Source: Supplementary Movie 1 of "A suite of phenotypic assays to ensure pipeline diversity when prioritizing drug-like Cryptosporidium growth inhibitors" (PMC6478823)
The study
The authors infect cultured human intestinal cells (HCT-8, ileocecal adenocarcinoma) with the apicomplexan parasite Cryptosporidium parvum (Iowa isolate) and build microscopy assays for different steps of its life cycle, to sort growth inhibitors by how they act. Inside host cells the parasite lives in a parasitophorous vacuole.

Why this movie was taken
It is a basic live view of infected cells, made to help design one of the assays. A nearly confluent HCT-8 monolayer on a fibronectin-coated glass-bottom dish was infected with oocysts triggered to excyst. No test compound is mentioned for this movie. Single panel, label-free transmitted light (Nomarski optics, 60x oil objective, NA 1.4), so grey levels reflect optical contrast and not a marker. Six frames, about 5 min apart, covering about 25 min; the printed clock starts at 0 with the recording, and the time since infection is not given. Scale bar 5 µm. No structure is labelled in the frames.

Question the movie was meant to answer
What do the parasites and their vacuoles do over time in living infected cells, and how quickly?

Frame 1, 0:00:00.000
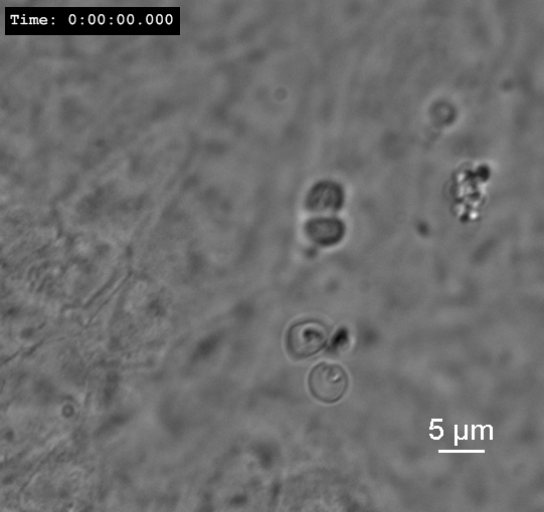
Cryptosporidium parvum is growing, or about to grow, on a sheet of HCT-8 intestinal cells, whose textured cytoplasm and borders are seen best at one side of the field. From other work, excysted sporozoites glide to the epithelium and become enclosed by host membrane in a vacuole that is intracellular but sits outside the host cytoplasm, at the apical surface. There each parasite rounds up, divides its nucleus three times in step and buds eight merozoites, which break out about 12 hours after invasion and invade again (PMC9015140). This movie asks how quickly such steps occur in living cells.

At the start, several parasite-sized bodies already differ in state. Two dense, abutting bodies, each about 4 µm across, are packed with material; the faint elongated streaks in one could be zoites, so they may be maturing meronts or unopened oocysts. Nearby, two thin-walled spheres of 4–5 µm are mostly clear, each with a small inclusion. They are probably emptied oocyst walls or vacuoles holding residual material, and a dense body presses against one. A coarse granular cluster farther away could be a meront full of merozoites or a degenerating remnant. Without a label or infection time, one frame cannot decide.

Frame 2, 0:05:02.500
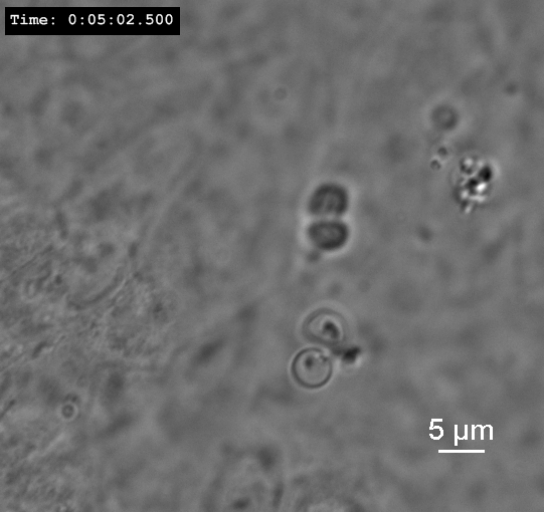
The two clear spheres and the dense body beside them behave as one loosely held group: over five minutes they turn together by roughly 45° and shift by about 2 µm, keeping their order and contacts. Vacuoles anchored separately in the apical membrane would not be expected to swing round like this, so emptied oocyst walls lying on the cells now seem more likely. The inclusions inside would then be residual bodies or unreleased zoites, and the dense body something stuck to the walls. Medium flow or host surface movement could turn the group; parasite gliding need not be involved.

The granular cluster has rearranged internally, and two bodies about 1 µm across now lie just outside it. They may be merozoites or granules that left it, but they could also have drifted into focus. The paired dense bodies stay closed and almost in place, with no release, so they are either still maturing or inactive.

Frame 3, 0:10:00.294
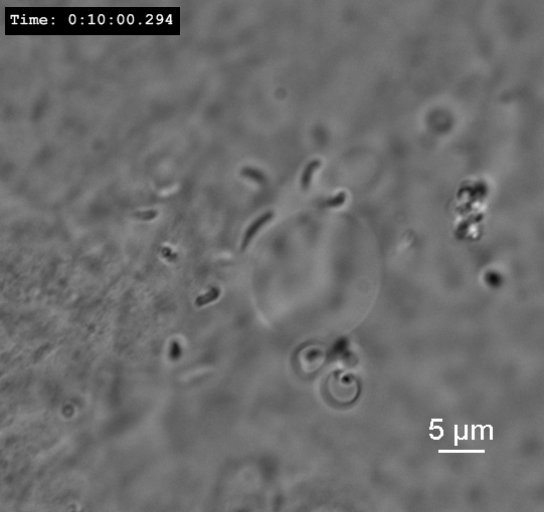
The two dense bodies have evidently ruptured, releasing motile-stage zoites over the host cells, so they were most likely mature meronts rather than inactive. Within a single five-minute gap both disappear, and slender, often slightly curved bodies, most 3–5 µm long, appear up to roughly 20 µm away. About eight zoite-like bodies are distinct, with around five more out of focus. That fits merozoites from two meronts, expected to hold 16, and no empty walls remain at the site, which argues against oocysts excysting. Not all are slender: two newly visible dense bodies, one near the textured host cells and one beyond the granular cluster, are already compact at about 2 µm, so they are either zoites seen nearly end-on or already shortening. The spread probably combines the force of rupture with gliding, but one frame cannot show movement.

A thin-walled, nearly clear sphere almost 15 µm across now occupies the area beside the former pair. It is probably a host membrane bleb, perhaps raised by damage during egress; a swollen vacuole membrane is less likely given its size.

The clear spheres have swung back as a group by roughly 65°, reversing their earlier turn, so they are loosely attached and rocking rather than steadily rotating. The granular cluster has lengthened without clearly releasing zoites.

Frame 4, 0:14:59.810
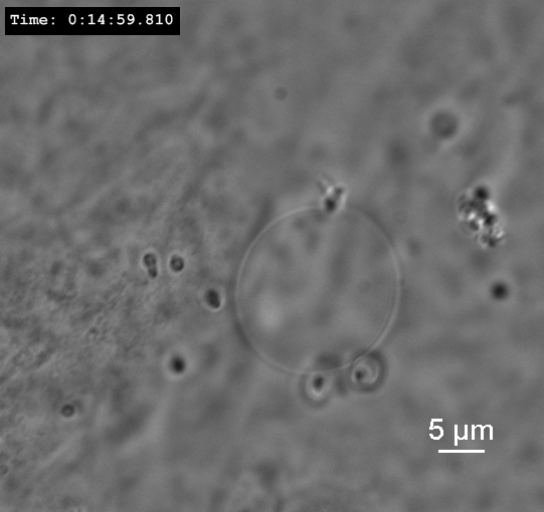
The freed zoites appear to be leaving their motile phase. Of the eight or so distinct bodies, almost none is still slender: those farthest out have gone from view, by gliding or by leaving the focal plane. Near the textured host cells, four compact bodies about 1.5–3 µm long remain, three of them within about 2 µm of where zoites or compact forms lay before; a fifth sits beyond the bleb, where a compact body already lay. In other work, sporozoite invasion takes about five minutes, after which the parasite, wrapped in host membrane, rounds up into a trophozoite (PMC13419397). These may be at that step, but a zoite seen end-on or a dying one would look similar. One is pin-shaped, about 3 µm long with a round head and a tail, as a half-rounded zoite would be. A small clump with projecting ends at the bleb's edge may be several zoites stuck together.

The host bleb widened from almost 15 to about 18 µm, close to doubling in volume if spherical. That suggests continuing fluid entry beneath membrane with little cortical support, so the host cell is probably injured. Its rim now reaches the clear spheres, which have turned again and may be pushed by it. The granular cluster still shows no clear release.

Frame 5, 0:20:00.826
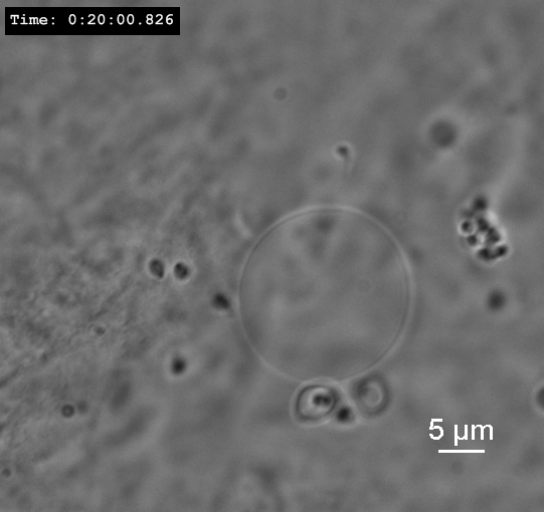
The parasites left near the host cells have stopped dispersing and look settled, which fits early invasion. All four compact bodies beside the textured cells persist, as does the one beyond the bleb, and holding still for five minutes makes zoites swimming end-on less likely. The pin-shaped one has drawn in its tail, shortening from about 3 to 2.3 µm while broadening from 1.3 to 1.6 µm, as a zoite rounding into a trophozoite would, although tilting could mimic this. They moved only about 1 µm or less, and the surrounding cell texture slid the same way by about half a micron, so much of that is drift of the whole field and gliding is not indicated. No vacuole membrane is resolved around them.

The clump at the bleb's edge is gone. One small body with a faint tail lies about 5 µm away, possibly a zoite from it, and a faint slender crescent lies beside the rim, so some zoites are probably still free.

The host bleb is still growing, but more slowly, from about 18 to 19.6 µm (roughly 30% more volume), so fluid entry may be starting to be opposed by membrane tension. The clear spheres moved outward with its rim, and a dense body now lies on their far side, so if it is the same one the group has rolled over. One sphere, now sharply focused, shows a distinct wall and a two-part inclusion, which supports an oocyst remnant. The granular cluster resolves into beads of 1–1.5 µm, without dispersing.

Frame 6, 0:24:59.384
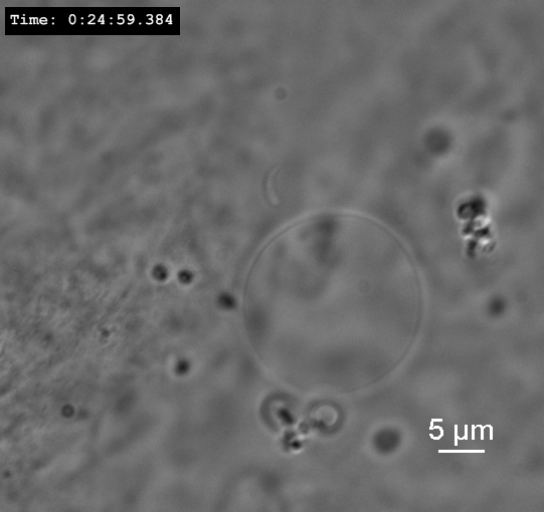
The parasites left near the host cells continue to round up in place, which fits new trophozoites but does not prove invasion. The close pair, one of which was still slightly elongated, are now both nearly circular, about 1.5–2 µm across, and the other compact bodies remain. All shifted only about 0.5–0.7 µm, no more than the cell texture around them, so they show no movement of their own; zoites dying on the cells could look the same. Not every zoite has settled: a slender crescent about 4 µm long lies beyond the bleb's rim. If it is the fainter one seen beside the rim before, it moved about 6 µm, against the drift of the field, by gliding or by being carried in the medium.

The host bleb widened from about 19.6 to 20.7 µm, adding just under 20% more volume, so fluid entry is slowing but has not stopped. The presumed oocyst remnants swung about 5 µm along its rim, still associated, and the granular cluster turned and rearranged without releasing zoites.

Here, egress fell within one five-minute gap, and compact, barely moving forms replaced most visible zoites by the next frame.

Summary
*Cryptosporidium parvum* is known to replicate in a host-membrane-wrapped vacuole at the epithelial surface, then release eight merozoites that invade again (PMC9015140). Here, two dense, abutting parasite bodies, probably mature meronts, stayed closed at 0 and 5 min. By 10 min both were gone and about eight distinct zoite-like bodies, most of them slender, with around five more out of focus, lay up to roughly 20 µm away; two other bodies or zoites were already compact. By 15 min few slender forms remained in view; four compact bodies sat near the host cells and a fifth beyond the bleb. All five stayed put to 25 min, moving little more than the field itself drifted. One pin-shaped form shortened from 3 to 2.3 µm by 20 min and was nearly circular by 25 min, consistent with a zoite becoming a trophozoite, though a dying zoite could look similar.

A clear sphere, probably a host membrane bleb, appeared beside the former pair by 10 min at almost 15 µm and reached about 20.7 µm at 25 min. The thin-walled spheres, probably emptied oocysts, rocked back and forth and shifted as a loose group. The granular cluster rearranged without clear release.

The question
The movie answers this partly. Egress is the clearest event: the 5 and 10 min frames show that two closed bodies emptied and their zoites spread within five minutes, but the rupture itself fell between frames. The 15–25 min frames suggest that some zoites become compact within about five minutes of being seen free and round up over the next ten. That pace fits live imaging elsewhere, where sporozoite invasion takes about five minutes and rounding follows (PMC13419397). The authors describe the movie as vacuole rupture with egress and formation of new vacuoles; the compact bodies are the likely new vacuoles, but no enclosing membrane is resolved, so invasion itself is not shown. The compact bodies can be followed from 15 to 25 min, but not matched securely to individual free zoites at 10 min, so gliding is not shown. Vacuole growth, nuclear replication and time since infection cannot be read from this movie.

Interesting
1. Both meronts emptied in the same interval. They may share a trigger, one rupture may have opened the other, or equal age or chance may explain it. In the paper's DMSO control movie, two neighbouring vacuoles also go in one 15 min interval, yet in another group some neighbours stay intact while others go, so proximity alone is not enough. I am fairly sure of the joint release, unsure of the cause. Imaging every few seconds across many adjacent and separated pairs, with a calcium reporter in the parasite, would test this.

2. The presumed bleb kept swelling after egress. If it was spherical, its volume rose about 2.8-fold in 15 min, fastest at first. In the DMSO movie, pale spheres of about 13 and 17 µm appear in the same interval in which two vacuoles about 4 µm across vanish at that place, which strengthens the link with rupture. Egress may injure the host cell and let fluid enter. A pale sphere also appears late in the compound C-1 movie, where the authors report no rupture, so the link is not exclusive. The growth is clear; its origin and cause are not. A membrane dye, a dye-exclusion test and altered medium osmolarity could separate a host bleb from a swollen vacuole.

3. Zoites differed in fate: some rounded up while one crescent remained at 25 min. This could reflect failed invasion, later release or lost viability; my confidence is low. Parasite tracking with viability and inside–outside staining would distinguish these.

